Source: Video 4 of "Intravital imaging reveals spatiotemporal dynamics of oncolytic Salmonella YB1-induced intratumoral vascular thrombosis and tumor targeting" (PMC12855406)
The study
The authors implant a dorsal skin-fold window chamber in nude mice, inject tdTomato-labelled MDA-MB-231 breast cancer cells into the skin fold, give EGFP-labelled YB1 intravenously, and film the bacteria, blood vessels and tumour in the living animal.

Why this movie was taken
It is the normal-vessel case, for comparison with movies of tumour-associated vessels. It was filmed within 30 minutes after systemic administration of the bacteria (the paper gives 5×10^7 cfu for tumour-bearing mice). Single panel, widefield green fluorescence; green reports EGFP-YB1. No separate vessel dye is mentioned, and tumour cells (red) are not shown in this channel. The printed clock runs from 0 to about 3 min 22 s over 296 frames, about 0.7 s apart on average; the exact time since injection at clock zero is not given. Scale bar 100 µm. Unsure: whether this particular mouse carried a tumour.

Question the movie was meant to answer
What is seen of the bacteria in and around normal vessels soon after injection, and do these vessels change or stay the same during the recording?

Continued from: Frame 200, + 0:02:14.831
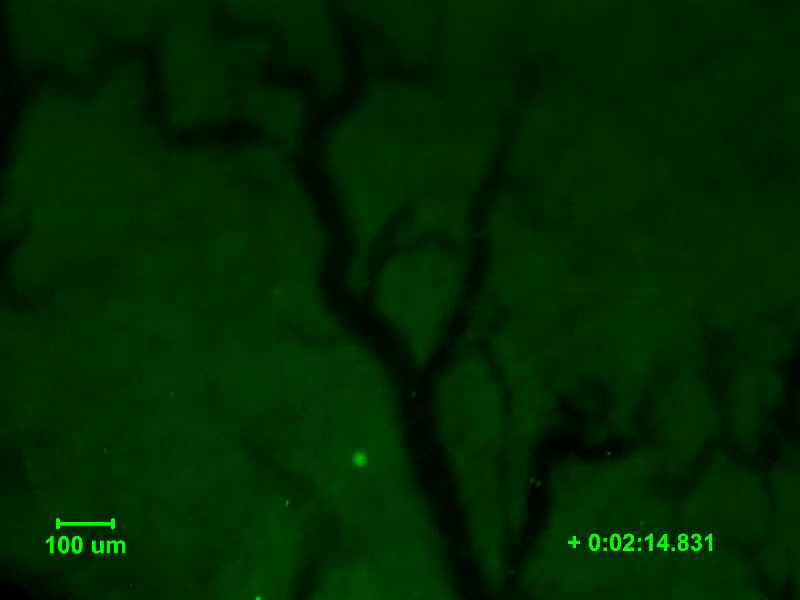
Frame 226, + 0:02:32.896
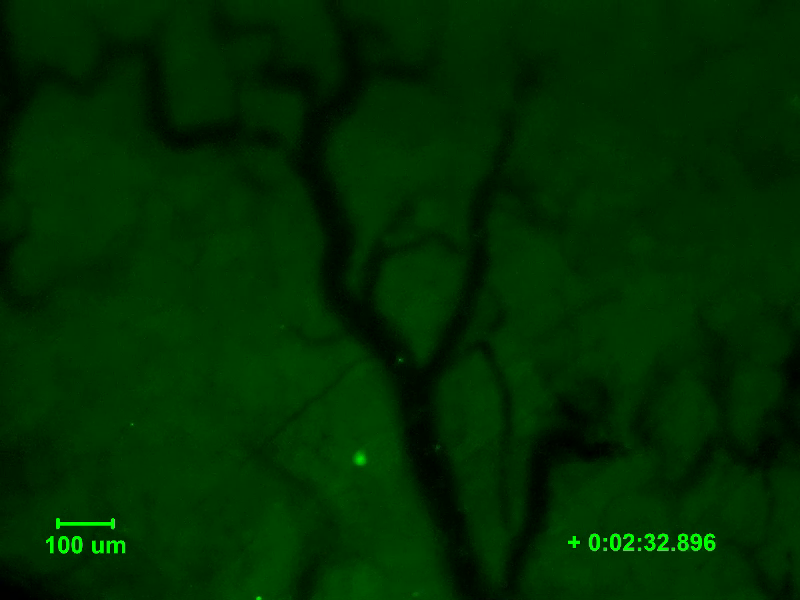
EGFP-YB1 continues to roll or be carried slowly through these vessels, and both large and fine branches release it again. In the lower-right branch, the two neighbours separate: one descends at about 12 µm/s and leaves by 2:31, while the other lags at roughly 6 µm/s. Different speeds in the same wall stream suggest separate tethering rather than carriage by one leukocyte.

Left of the left branch, the bacterium lodged in the curving fine vessel steps about 30 µm along it at 2:20, holds again from about 2:21 to 2:30, then moves another 25 µm or so. Its repeated stops on one continuous course support capillary lodging with intermittent drainage. Farther left, another creeps about 90 µm away over 15 s, steadily enough to suggest an unseen capillary or carriage by flow.

At the left branch, a bacterium near the straight fine vessel's mouth slides about 45 µm to the fork between 2:29 and 2:31 and stops there; another is caught at the right trunk wall at about 2:32. The slender vessel and upper-left link darken as nearby fine vessels sharpen, so focus probably explains most of it. Main calibres hold, without EGFP haze outside.

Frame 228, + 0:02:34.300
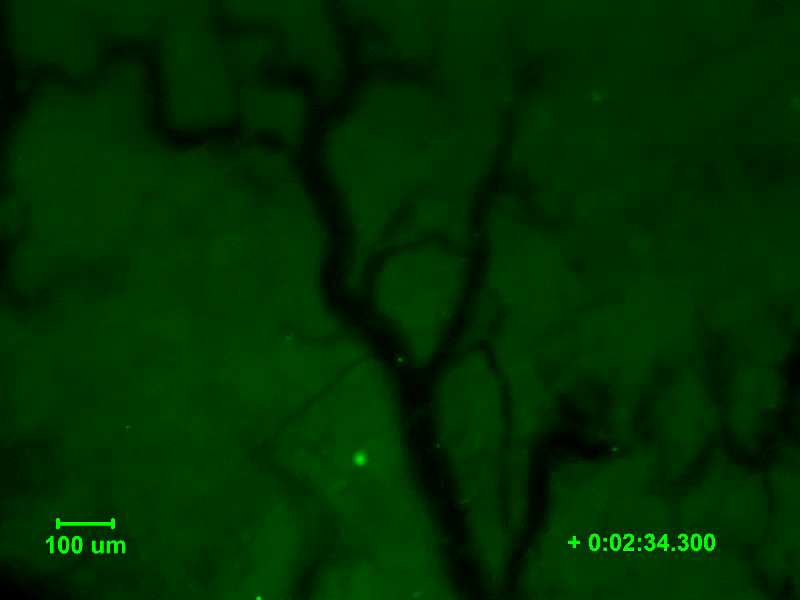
EGFP-YB1 is draining from a fine dermal vessel toward the left branch while other bacteria stay held at the walls of larger vessels. The bacterium released at the tip of the curving fine vessel advances about 20 µm along it in 1.4 s. Its steady movement toward the branch, at roughly 14 µm/s, strengthens the reading of temporary capillary lodging followed by drainage. Farther left, the creeping speck continues away at about 7 µm/s, probably in an unseen capillary or on a crawling leukocyte.

The specks at the fork and right trunk wall keep their places, favouring brief attachment to endothelium or a leukocyte. An elongated speck becomes clear about 110 µm farther along that wall, by an unresolved route.

At the far end of the lower-right vessel's horizontal limb, EGFP seems to move about 20 µm toward the bend. If this is one bacterium, it runs opposite to the earlier passage, weakening my inflow explanation. Main calibres hold, without EGFP haze outside.

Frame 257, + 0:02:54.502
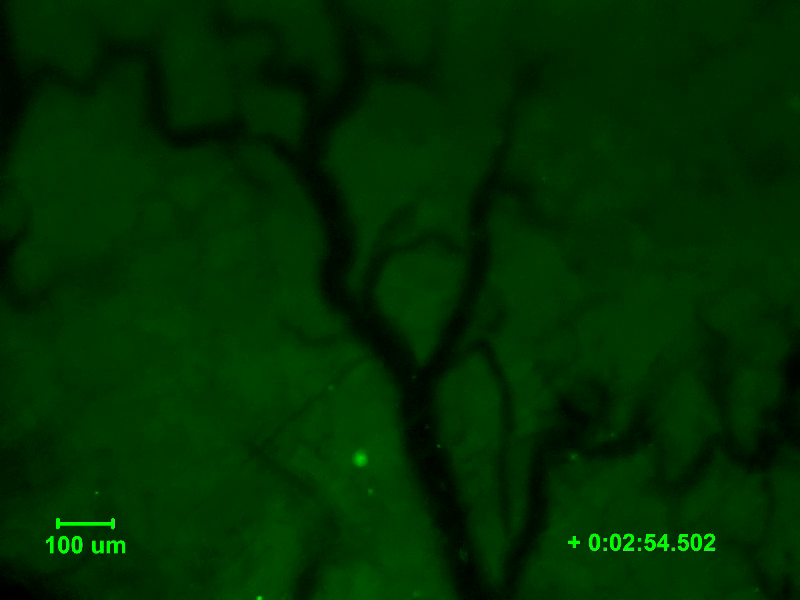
EGFP-YB1 is held on a large normal vessel while a fine one delivers another bacterium. The right trunk-wall speck keeps its place for the whole 20 s, which fits firm attachment to endothelium or an arrested leukocyte, though the hold on the upper right branch earlier lasted longer. The previous fork speck has gone, but another holds there from about 2:47, so capture continues beside release. In the straight fine vessel, a bacterium first clear at about 2:42 advances some 200 µm toward the left branch by the end, at 15-20 µm/s, as expected for slow drainage into a venule.

In the dermis at far left, the creeping bacterium slows from about 9 µm/s to nearly a stop, probably lodging in an unseen capillary. Leukocyte crawling, which I suggested, is usually below 1 µm/s, so carriage by flow or a rolling leukocyte suits its earlier speed better. The bacterium in the curving fine vessel pauses near the left branch by 2:38, then is lost after 2:47; its entry is unseen.

On the horizontal limb, EGFP moves roughly 75 µm toward the bend and stops by 2:51, favouring drainage that way if it is one bacterium. Darkening of the limb and upper-left link is probably focus. Main calibres hold, without EGFP haze outside.

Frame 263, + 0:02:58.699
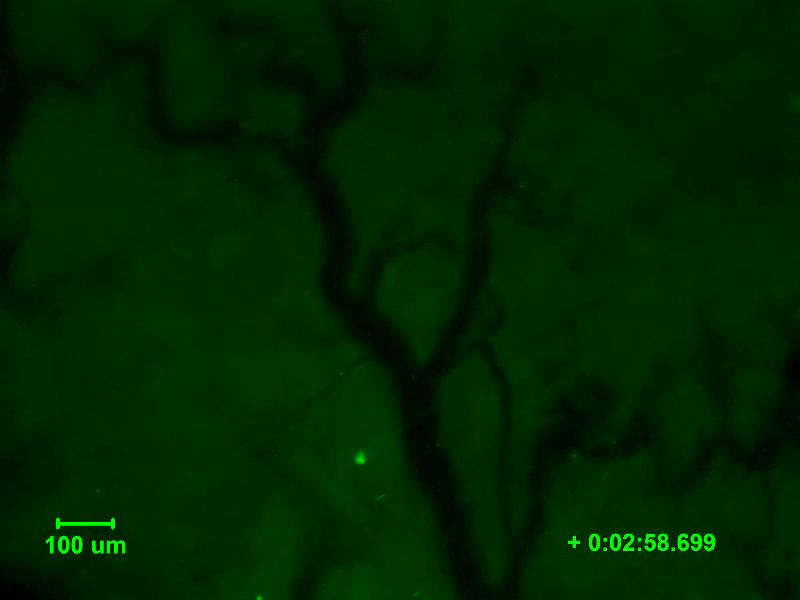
EGFP-YB1 is mostly being held over these 4 s, while fine vessels still deliver bacteria slowly. The right trunk-wall bacterium keeps its place, extending its hold to about 24 s, and the fork speck also persists. Both favour attachment to endothelium or an arrested leukocyte. On the horizontal limb, the bacterium that stopped near the bend stays fixed, while its neighbour holds until about 2:58 and then shifts roughly 10-15 µm, as if loosely tethered. The far-left bacterium has now stopped, which supports capillary lodging.

In the straight fine vessel that meets the left branch just above the fork, a speck advances about 30 µm toward the branch, roughly 7 µm/s if it is one bacterium. This fits slow drainage into a venule. Short-lived, elongated specks below the large tissue spot suggest faster passage through unseen capillaries.

The final field-wide dimming and softer vessel edges are illumination or focus, not closure. Main calibres hold, with no EGFP haze outside.

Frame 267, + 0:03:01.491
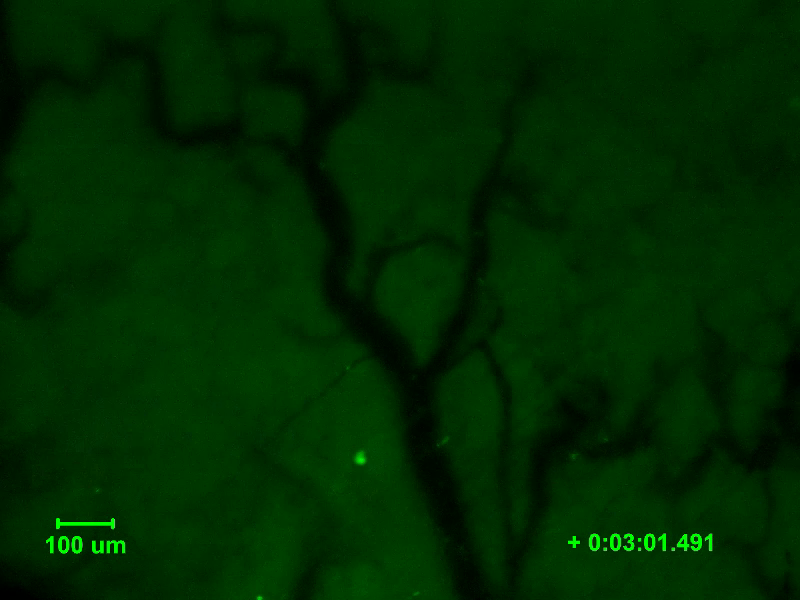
One EGFP-YB1 bacterium or small clump appears to pass obliquely across the trunk instead of along it, probably inside an unresolved fine vessel lying over or under it. The elongated speck below the large tissue spot lines up with one that enters the trunk outline at 3:00.1, then advances about 55-60 µm to the right wall by 3:01.5. If it is the same one, its speed is roughly 30-65 µm/s. It ends at the long-held wall site, where the two can no longer be separated. My "right trunk-wall" attachment may therefore have been lodging in this crossing vessel; capture on trunk endothelium remains possible.

The straight fine vessel still delivers its bacterium toward the left branch, about 17 µm at 6 µm/s. On the horizontal limb, one bacterium stays fixed while its neighbour creeps about 15 µm toward the bend, then pauses. The far-left bacterium remains stopped, supporting capillary lodging.

EGFP reappears at the mid right branch. Fine vessels sharpen together, probably from focus; main calibres hold, with no EGFP haze outside.

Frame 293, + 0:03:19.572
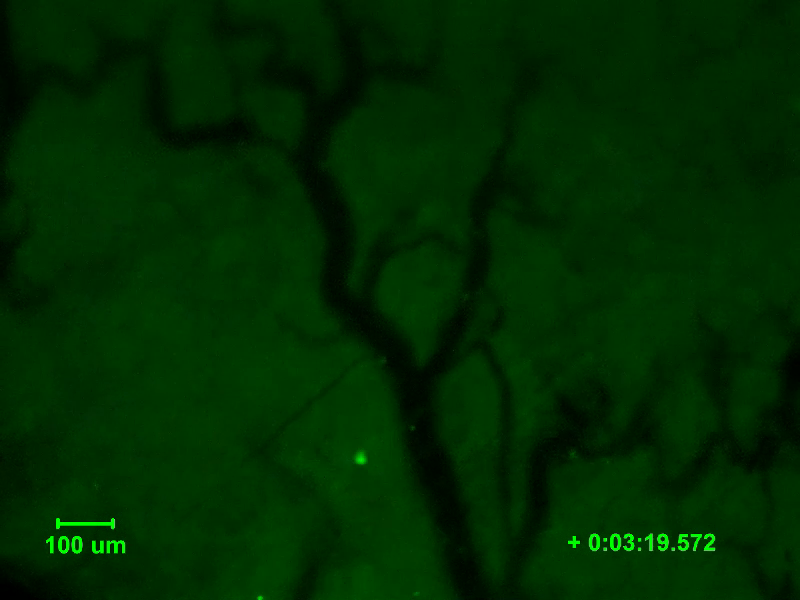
EGFP-YB1 drains from small vessels into the left branch, but delivery can end in capture. The straight fine vessel's bacterium advances at about 6-7 µm/s, reaches the branch wall by 3:10 and stays within several micrometres there to 3:19, probably tethered to venular endothelium or an arrested leukocyte, or lodged in the narrow outlet. From the arching vessel, another passes into the same branch at about 15 µm/s between 3:04 and 3:10, which supports slow wall-guided entry, then is lost.

The bacterium that crossed the trunk separates from the held right-wall speck, loops back over the trunk by 3:04 and settles near its left wall from 3:07. Such a curved course against the trunk's line favours a fine vessel lying over or under it. The right-wall speck stays until about 3:09, a hold of some 37 s. In the lower-right branch, a bacterium descends about 40 µm in 3 s, then turns back and crosses to the other side, again suggesting an overlying fine vessel or local eddying. The bend bacterium remains fixed, and another is caught at the right branch's wall from about 3:07.

Main calibres hold, without EGFP haze outside, so repeated contacts cause no visible dilation, closure or gross leakage within this recording.

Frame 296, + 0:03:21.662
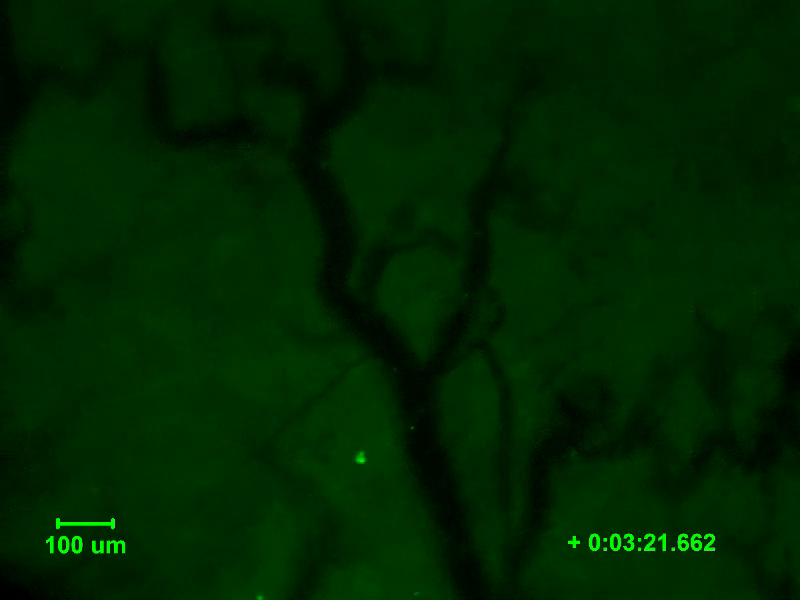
EGFP-YB1 is let go again after a brief hold, completing delivery from a fine dermal vessel into a venule. The bacterium held where the straight fine vessel meets the left branch stays put until 3:20, about 10 s in all, then moves about 25 µm toward the junction by 3:21.7. At roughly 15-18 µm/s along the wall, it is probably rolling on endothelium or carried by a rolling leukocyte. This slow wall-guided release favours loose tethering, although earlier lodging at the narrow outlet remains possible.

The left trunk-wall speck keeps its place, extending its hold to about 14 s. The bend bacterium also stays but dims, and the far-left one is no longer clear; the image softens, so neither loss need mean detachment.

Main calibres hold, without EGFP haze outside. Over about 3 min 22 s, these normal vessels carry, catch and release bacteria without visible dilation, closure or gross leakage; escape of single bacteria cannot be excluded at this resolution.

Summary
These normal skin vessels drain fine dermal branches into converging, probably venular, limbs and a trunk. Haemoglobin makes them dark, so EGFP-YB1 shows as sparse specks, probably single bacteria or small clumps. From the start, some bacteria were held at walls while others crept along. An upper-left wall bacterium stayed for the first 44 s. In the slender vessel, one stopped at about 33 s and moved on after 63 s. On the upper right branch, one was caught at 0:24-0:25 and released at 1:44. In a curving fine vessel, one stopped in steps from 1:22 to 2:30, then moved toward the left branch. At about 2:04-2:14, one passed from the arching vessel's mouth into the trunk, slowing from roughly 30 to 7 µm/s. From 2:32 to 3:09, EGFP held at the right trunk wall, or in a crossing vessel. The straight fine vessel delivered a bacterium to the left branch by 3:10, and it moved on after 3:20. Weak endothelial tethering, rolling leukocytes or capillary lodging could explain this stop-and-go transport. Main calibres held throughout.

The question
Soon after injection, few EGFP-YB1 are seen; most lie in or along vessels. Many contacts last seconds, but several last 30-45 s and one about 78 s; those followed to their end were reversible, and a few still held at the end. Some specks lie in dermis without a visible vessel, but they follow narrow, repeated or curved paths, probably unseen capillaries. The main vessels stay the same: trunk, left and right branches kept widths near 64, 52 and 36 µm, varying by about 1 µm with no trend, so a 10% dilation would have shown. No EGFP haze appears outside. Fine vessels change contrast, probably from focus. For comparison, a vessel segment in one of the paper's tumour movies loses its dark blood column during the recording; no main vessel does so here. The movie answers clearly for gross calibre over 3 min 22 s, but only partly for bacterial location and leakage, because single-bacterium escape, small leaks of unlabelled plasma and later changes cannot be excluded.

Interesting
1. Tracked bacteria often moved at 5-30 µm/s, far slower than typical venular blood (about 1.9 mm/s at the centreline of 30 µm mouse muscle venules, PMC4396399). Borrelia dragging along mouse skin venules takes 3-20 s per 100 µm, a similar pace (PMC2542414), so wall tethering is plausible for YB1, as is carriage by leukocytes. Confidence is moderate for slowing and low for mechanism; sampling every 0.7 s misses fast bacteria and favours slow ones. Faster imaging with labelled leukocytes, plasma and inert beads would test it.

2. Stops clustered at bends and outlets: the lower-right bend twice, around the fork repeatedly, beside the arching vessel's outlet, and along one curving fine vessel. Local endothelial adhesiveness or disturbed flow could create capture sites. Confidence is low, since numbers are small. The mid right-branch EGFP does not count, because it stays nearly all movie and may be one fixed object. Mapping stops against wall shear, with selectin or ICAM-1 staining and blockade, would test it.

3. The roughly 20 µm tissue spot stayed fixed for the whole movie, unlike the specks. It could be a phagocyte holding bacteria, a clump or autofluorescent material. Confidence in its identity is low. Pre-injection imaging, spectral separation and macrophage staining would distinguish these.

